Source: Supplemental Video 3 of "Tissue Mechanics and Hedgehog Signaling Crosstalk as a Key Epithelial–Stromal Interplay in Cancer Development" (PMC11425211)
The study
The authors use mouse models, human tissue and cultured cells to study matrix stiffness and Hedgehog signalling in oral and oesophageal cancer. In culture, they grow cells on hydrogels of defined stiffness.

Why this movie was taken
It belongs to a collective migration assay with HSC3 cells, a human oral squamous carcinoma line. Cells were confined by a PDMS mold on a methacrylated hyaluronic acid hydrogel, soft (5 kPa) or stiff (20 kPa), with or without the GLI2 inhibitor GANT61 (15 µM, 24 h beforehand and kept during filming). The text points to this movie as GANT61-treated cells, probably on the stiff gel; no label in the frames confirms treatment or stiffness. Medium held 1% FBS and mitomycin C. Brightfield, single panel, no fluorescent marker. Drawn lines: green, initial cell edge; blue, final edge at 18 h. The clock runs 00:00:00 to 18:00:00 (h:min:s); stated imaging interval 20 min. Red scale bar unlabelled, probably 100 µm as in the matching figure.

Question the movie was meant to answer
How does the edge of the cell sheet move over 18 h under this condition, and what do the cells at the front do?

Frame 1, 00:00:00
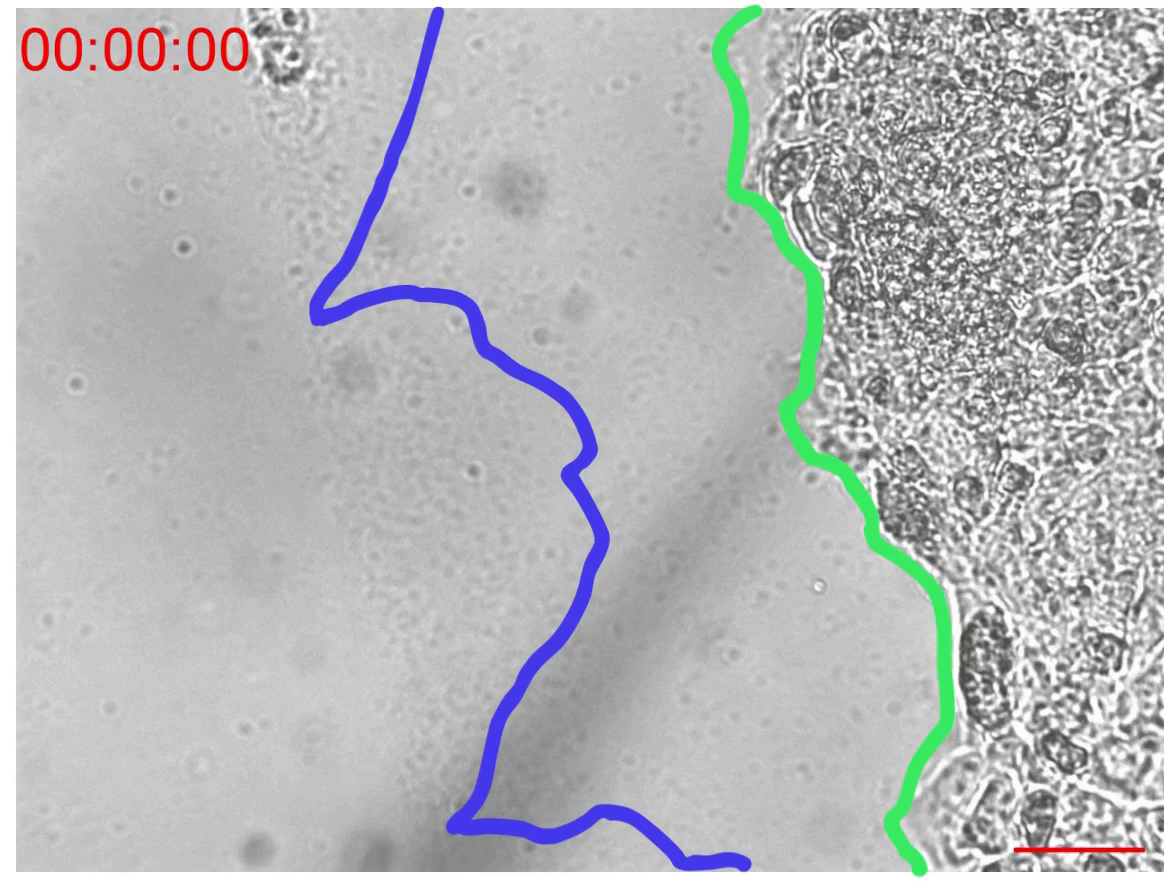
An epithelial sheet of HSC3 oral carcinoma cells has just been given free space: the PDMS mold that confined it is gone, and the cells now border bare hyaluronic acid hydrogel. In epithelial sheets generally, cells at such a border push out actin-driven lamellipodia, grip the matrix through integrin adhesions and pull on it with actomyosin, while cell-cell junctions pass that tension to the rows behind. Stiffer gels usually support stronger traction. The experiment asks whether the front still advances when GLI2, the transcription factor at the end of the Hedgehog pathway, is inhibited by GANT61, the probable treatment here. With mitomycin C blocking division, advance should come mainly from migration and spreading rather than growth.

For now the sheet lies just behind its starting line. Its cells are crowded, with boundaries hard to resolve and a dense, granular texture that suggests local piling up. The margin is scalloped but compact, with no obvious leader cell or long protrusion, and a thick, elongated granular cell or small cluster lies along it. The gel ahead is essentially free of cells, apart from a separate clump far from the front and an out-of-focus dark spot ahead of the upper margin. The authors' final outline lies roughly 165–390 µm ahead if the bar is 100 µm, about five to thirteen cell diameters, so a long and uneven advance is expected.

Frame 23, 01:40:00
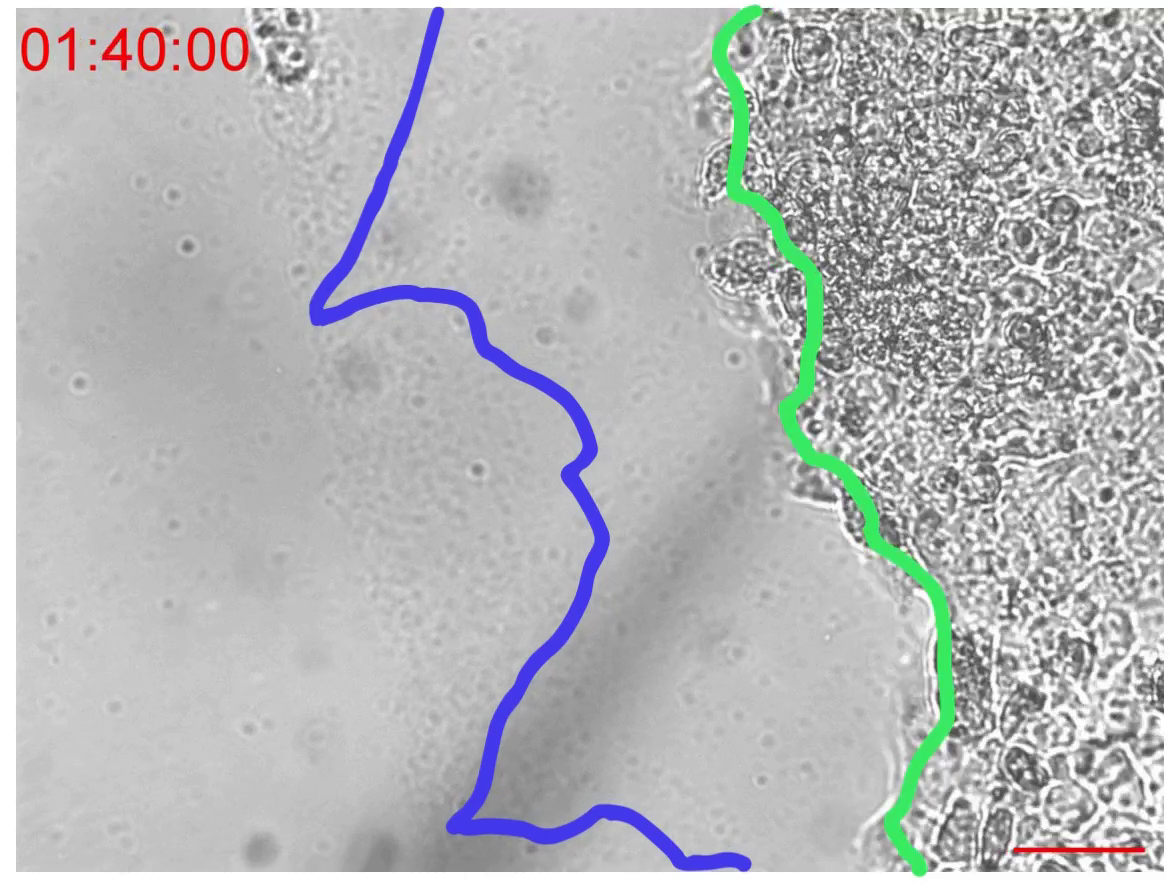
The sheet has begun to advance, with front cells extending onto the bare gel while the rows behind move up with them. Margin cells reach the starting line within about 40 minutes. By 01:00 a rounded granular cell or small cluster has pushed past it in the upper-middle bay, with a thin, clear skirt at its base. By 01:40 more bulky cells have crossed higher up, while the lower margin carries mainly thin, low-contrast sheets, probably actin-driven lamellipodia.

The thick granular body at the lower margin, the dense patch behind the upper front and the rows far behind have all moved toward the gap, by about 20–40 µm relative to the gel. The whole visible sheet is therefore travelling from the start, through junctional pulling, relaxation of crowding, or both; brightfield cannot separate them. The advancing cells remain attached to the sheet, and no lasting leader is clear yet. If GANT61 is present, GLI2 inhibition has not blocked the start of migration; whether it slows it requires the untreated control.

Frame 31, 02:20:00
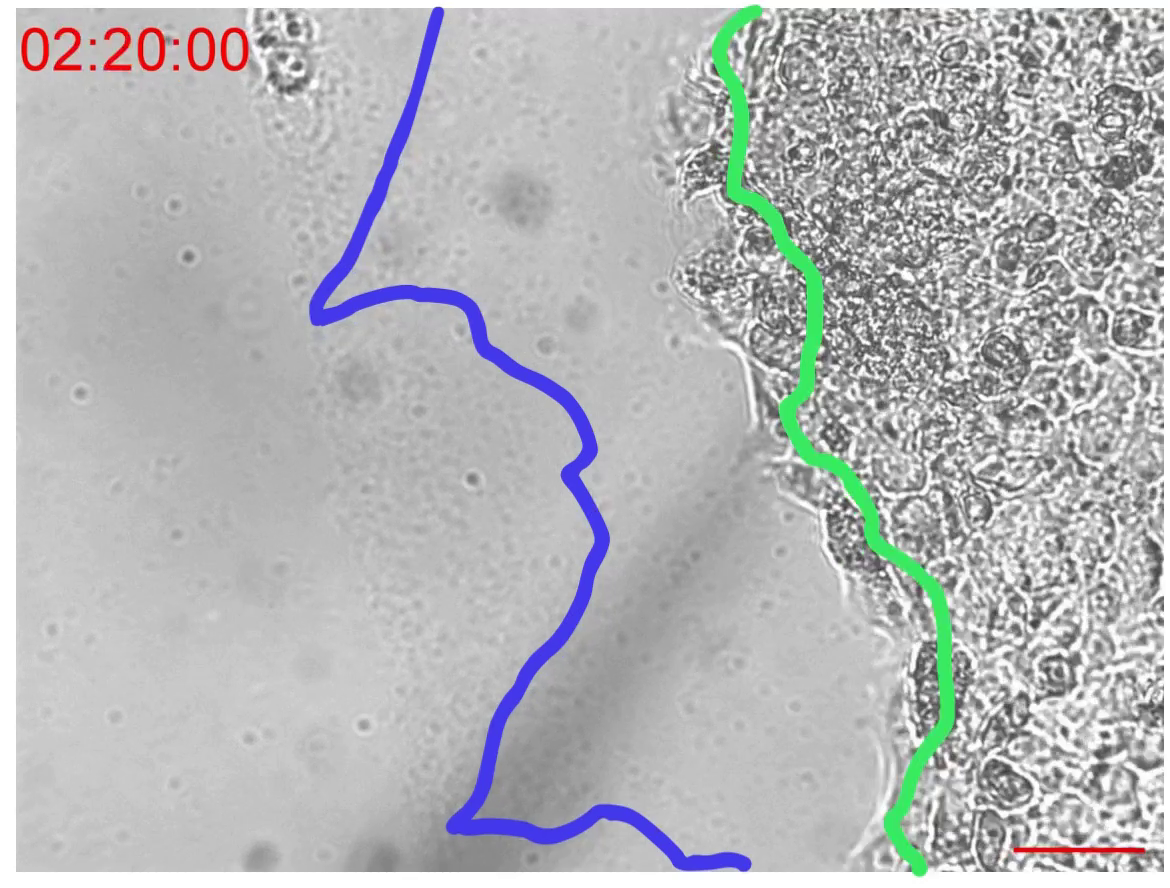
The sheet is now advancing along its whole visible margin, and its rows behind are travelling faster than before. Relative to the gel, the dense patch and the rear cells move at roughly 25 µm/h, close to the pace of the front, so the sheet shifts as a connected layer and not only by its edge. The lower granular body, just behind the starting line at 01:40, straddles it by 02:00 as a thin lamella reaches farther ahead; to 02:20 it goes on more slowly. A granular cell in the middle follows a similar course, while the upper bulky cluster creeps forward more steadily. Protrusion, adhesion and then actomyosin pulling of the body probably underlie the front's movement, though release of crowding in the confined sheet could push it as well.

Below the upper cluster, the margin has drawn into a smooth, nearly straight edge between projecting cells. It may be a lamella under tension or a contractile actin cable; neither is resolved. Behind the front more individual cells become distinguishable, consistent with crowded cells spreading out, although focus may contribute. Advance remains cohesive, with no single leader established.

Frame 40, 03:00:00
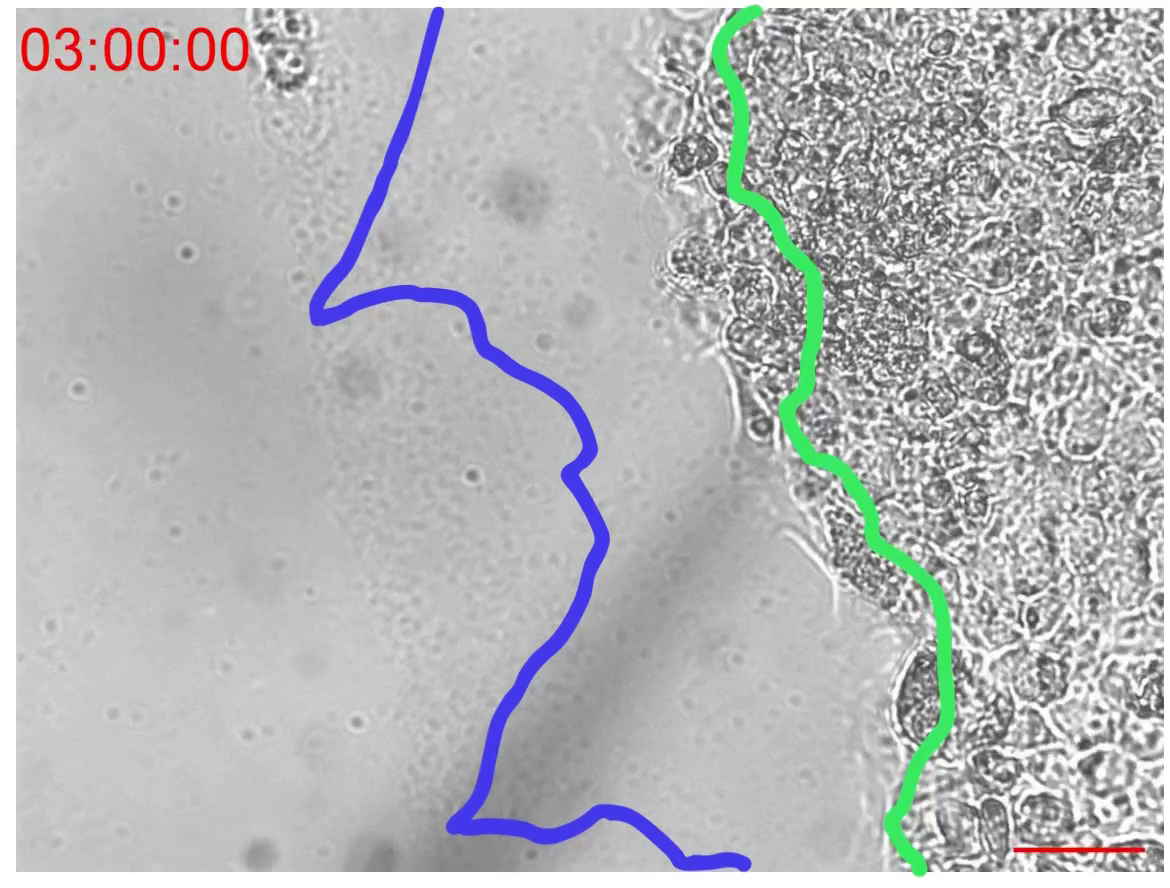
The sheet keeps advancing, but unevenly: the upper front gains most while the cell bodies in the middle nearly stall behind a newly extended, thin curved lamella. Upper margin cells spread ruffled, low-contrast protrusions onto the gel, especially by 03:00, and a rounded dark cell sits just behind them. The bulky cluster below acquires a broader thin skirt, probably new lamellipodial adhesion ahead of its thick cell bodies. At the lower margin, the granular body's leading edge gains about 12 µm at an even pace and bulges by 03:00, so it is being carried along rather than jumping forward, though partial rounding from weakened adhesion could add to the bulge.

The smooth edge beneath the upper cluster persists as it creeps forward, and a small round body appears behind it by 02:40. A tensioned lamella or actin cable both remain possible.

Behind the front, a recognisable dark-rimmed cell shifts toward the gap by less than a cell diameter, and the rear rows as a whole move at roughly 14 µm/h, supporting coordinated movement beyond the first row. Cells farther back show broader outlines, consistent with crowding relaxing, while a dense patch persists close to the front, so spreading is not uniform.

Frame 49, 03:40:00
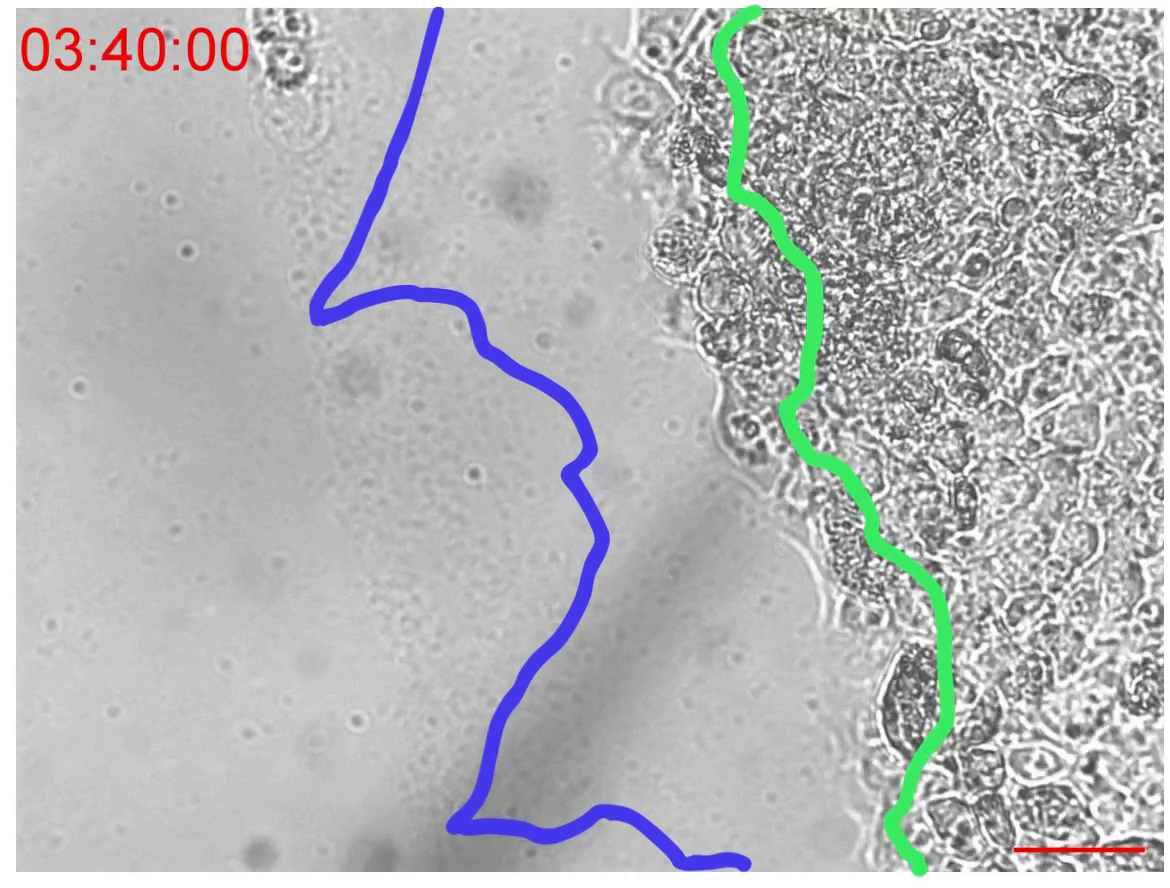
The sheet's front is now spreading by thin lamellae along several stretches at once, and the middle, nearly stalled before, has resumed advancing. At the upper margin a pale rounded cell appears ahead of its neighbours by 03:20 and by 03:40 has a clear, ruffled skirt, probably new lamellipodial adhesion. It still touches the sheet, so it is only a candidate leader. The dark cell behind it loses its round outline, which fits spreading.

The smooth edge below the bulky cluster changes little to 03:20, then broadens and moves forward with several round bodies enclosed behind it. That favours an advancing lamella over a purely contractile cable, though a thin actin cable along its rim remains possible. The lower granular body bulges a little farther onto the gel.

Behind the front, the recognisable dark-rimmed cell again shifts toward the gap, and cells farther back show larger, clearer outlines. Rear cells therefore appear to be spreading as they follow, while the dense patch near the front persists.

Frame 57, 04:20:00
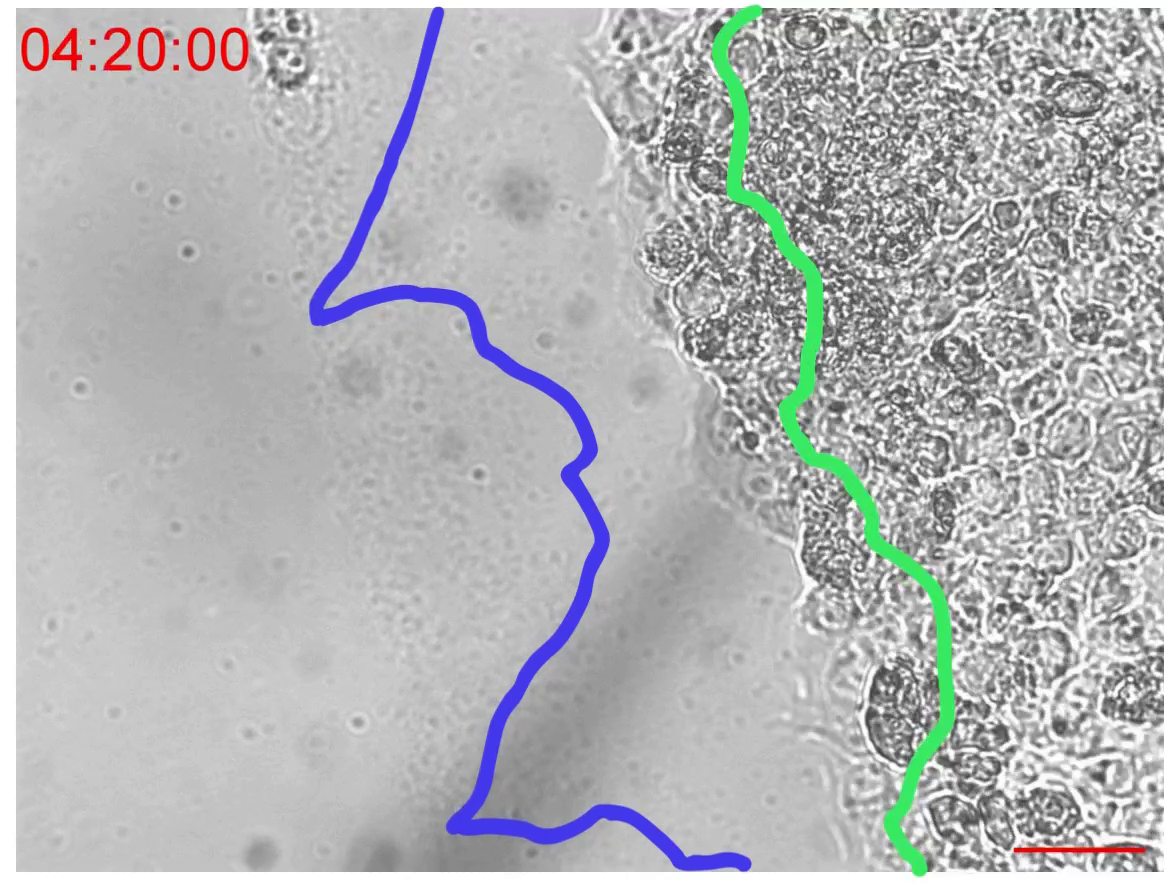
The front is now moving mainly by cell bodies catching up with the lamellae laid down earlier. In the middle, the curved thin edge mostly holds its place to 04:00 while the granular body stays behind it. By 04:20 that body has moved up almost to the rim, with a rounder cell just below. Protrusion first and body second fits adhesion followed by actomyosin pulling, and weakens the idea of a purely contractile cable. Just above, a smooth, thin lamella broadens onto the gel.

At the upper margin, the pale candidate leader loses its round outline and merges into a broad, flattened front with a sharp edge. It now looks more like shared advance than a lasting single leader. The bulky cluster gains little. The lower granular body edges forward behind ruffled lamellae, and internal boundaries suggest that it is several cells.

The dense patch breaks up into more distinguishable cells, consistent with crowding relaxing, though focus may contribute. A dark body in the rows behind also shifts toward the gap.

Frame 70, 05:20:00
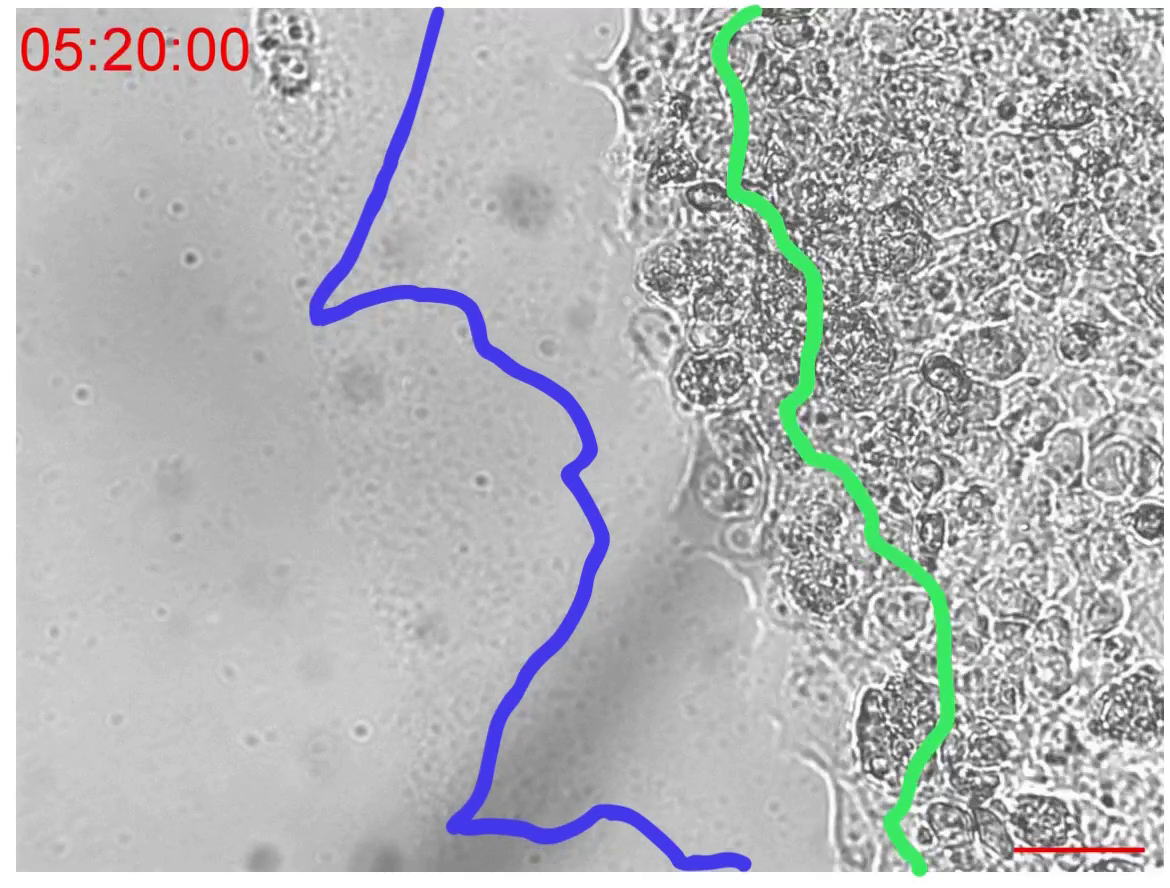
The front now redistributes its advance: the middle gains ground while the upper lamella partly retracts. Below the bulky cluster, a pale rounded cell becomes clear within the lamella by 05:20, and a new curved, sharp-rimmed sheet spreads beyond the granular body, mostly after 05:00. That body follows only slightly, so protrusion is again leading cell-body movement.

The upper margin straightens by 05:00, then becomes concave by 05:20, leaving a thin strand reaching onto the gel. Part of this edge has probably lost adhesion and recoiled under actomyosin tension, with the strand marking a remaining attachment. The flattened upper front was therefore not a lasting gain. The bulky cluster barely advances, though a thin skirt forms beneath it; the lower granular body gains little behind a sharper lamellar rim.

Several dark-rimmed cells in the rows behind again shift modestly toward the gap, and the dense patch resolves into separate granular clumps. Rear cells thus still follow without a single leader, consistent with junctional pulling or crowding relief.

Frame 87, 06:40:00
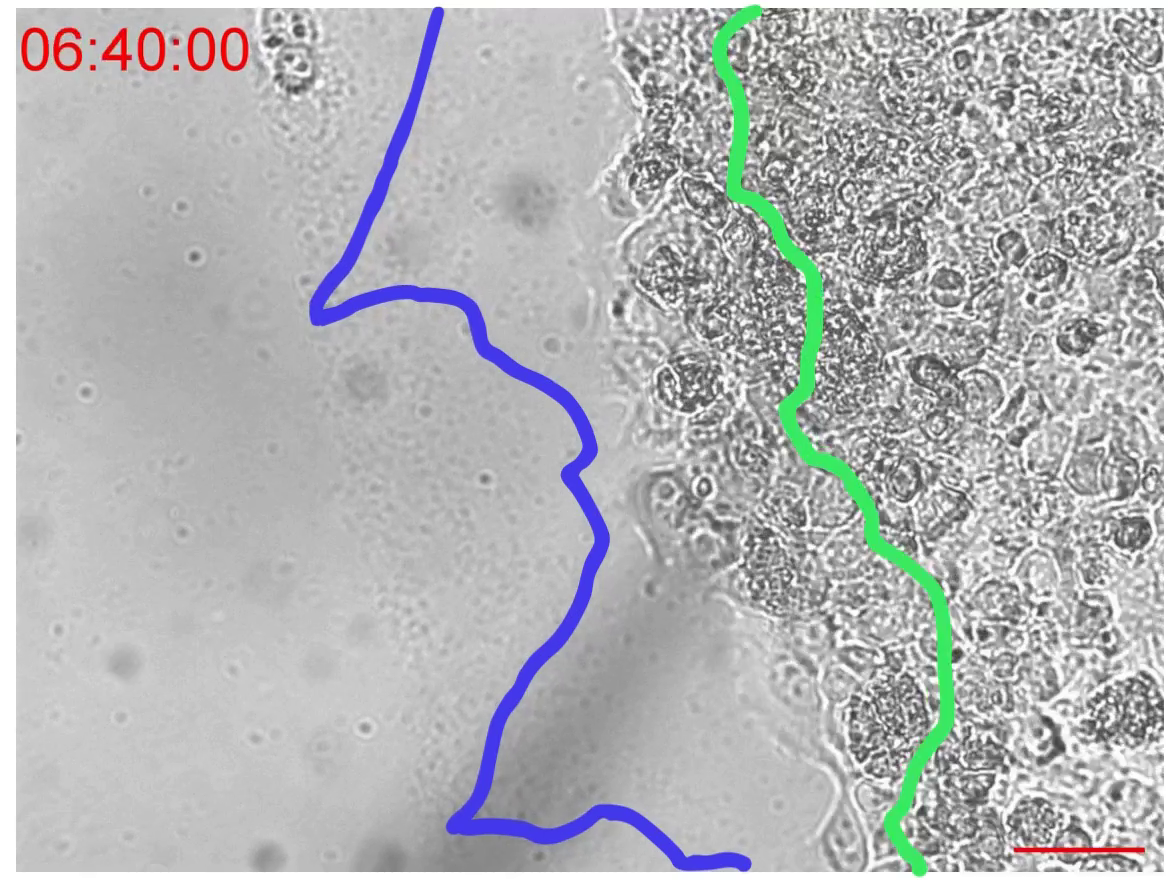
The middle of the front now makes the largest gain, as cells from behind the smooth edge move onto the gel. The pale rounded cell below the bulky cluster changes little until 06:00. By 06:20 it and one or two small round neighbours form a projecting group, and a thin curved rim lies ahead of them by 06:40. This burst fits new adhesion followed by actomyosin pulling. The group is still joined to the sheet, so it is a candidate for shared leadership.

The granular body beside it catches up with its lamella, whose curved rim disappears. The bulky cluster loosens into distinguishable cells and sends out a broad, ragged lamella, ending its near-stall. At the upper margin, the thin strand persists to 06:00 and then disappears with little net advance, probably by detachment or resorption. The lower granular body rounds but hardly moves, while pale cells become visible in the lamella ahead.

Rear cells shift forward less than the middle group, so the sheet stretches or rearranges rather than sliding as a block.

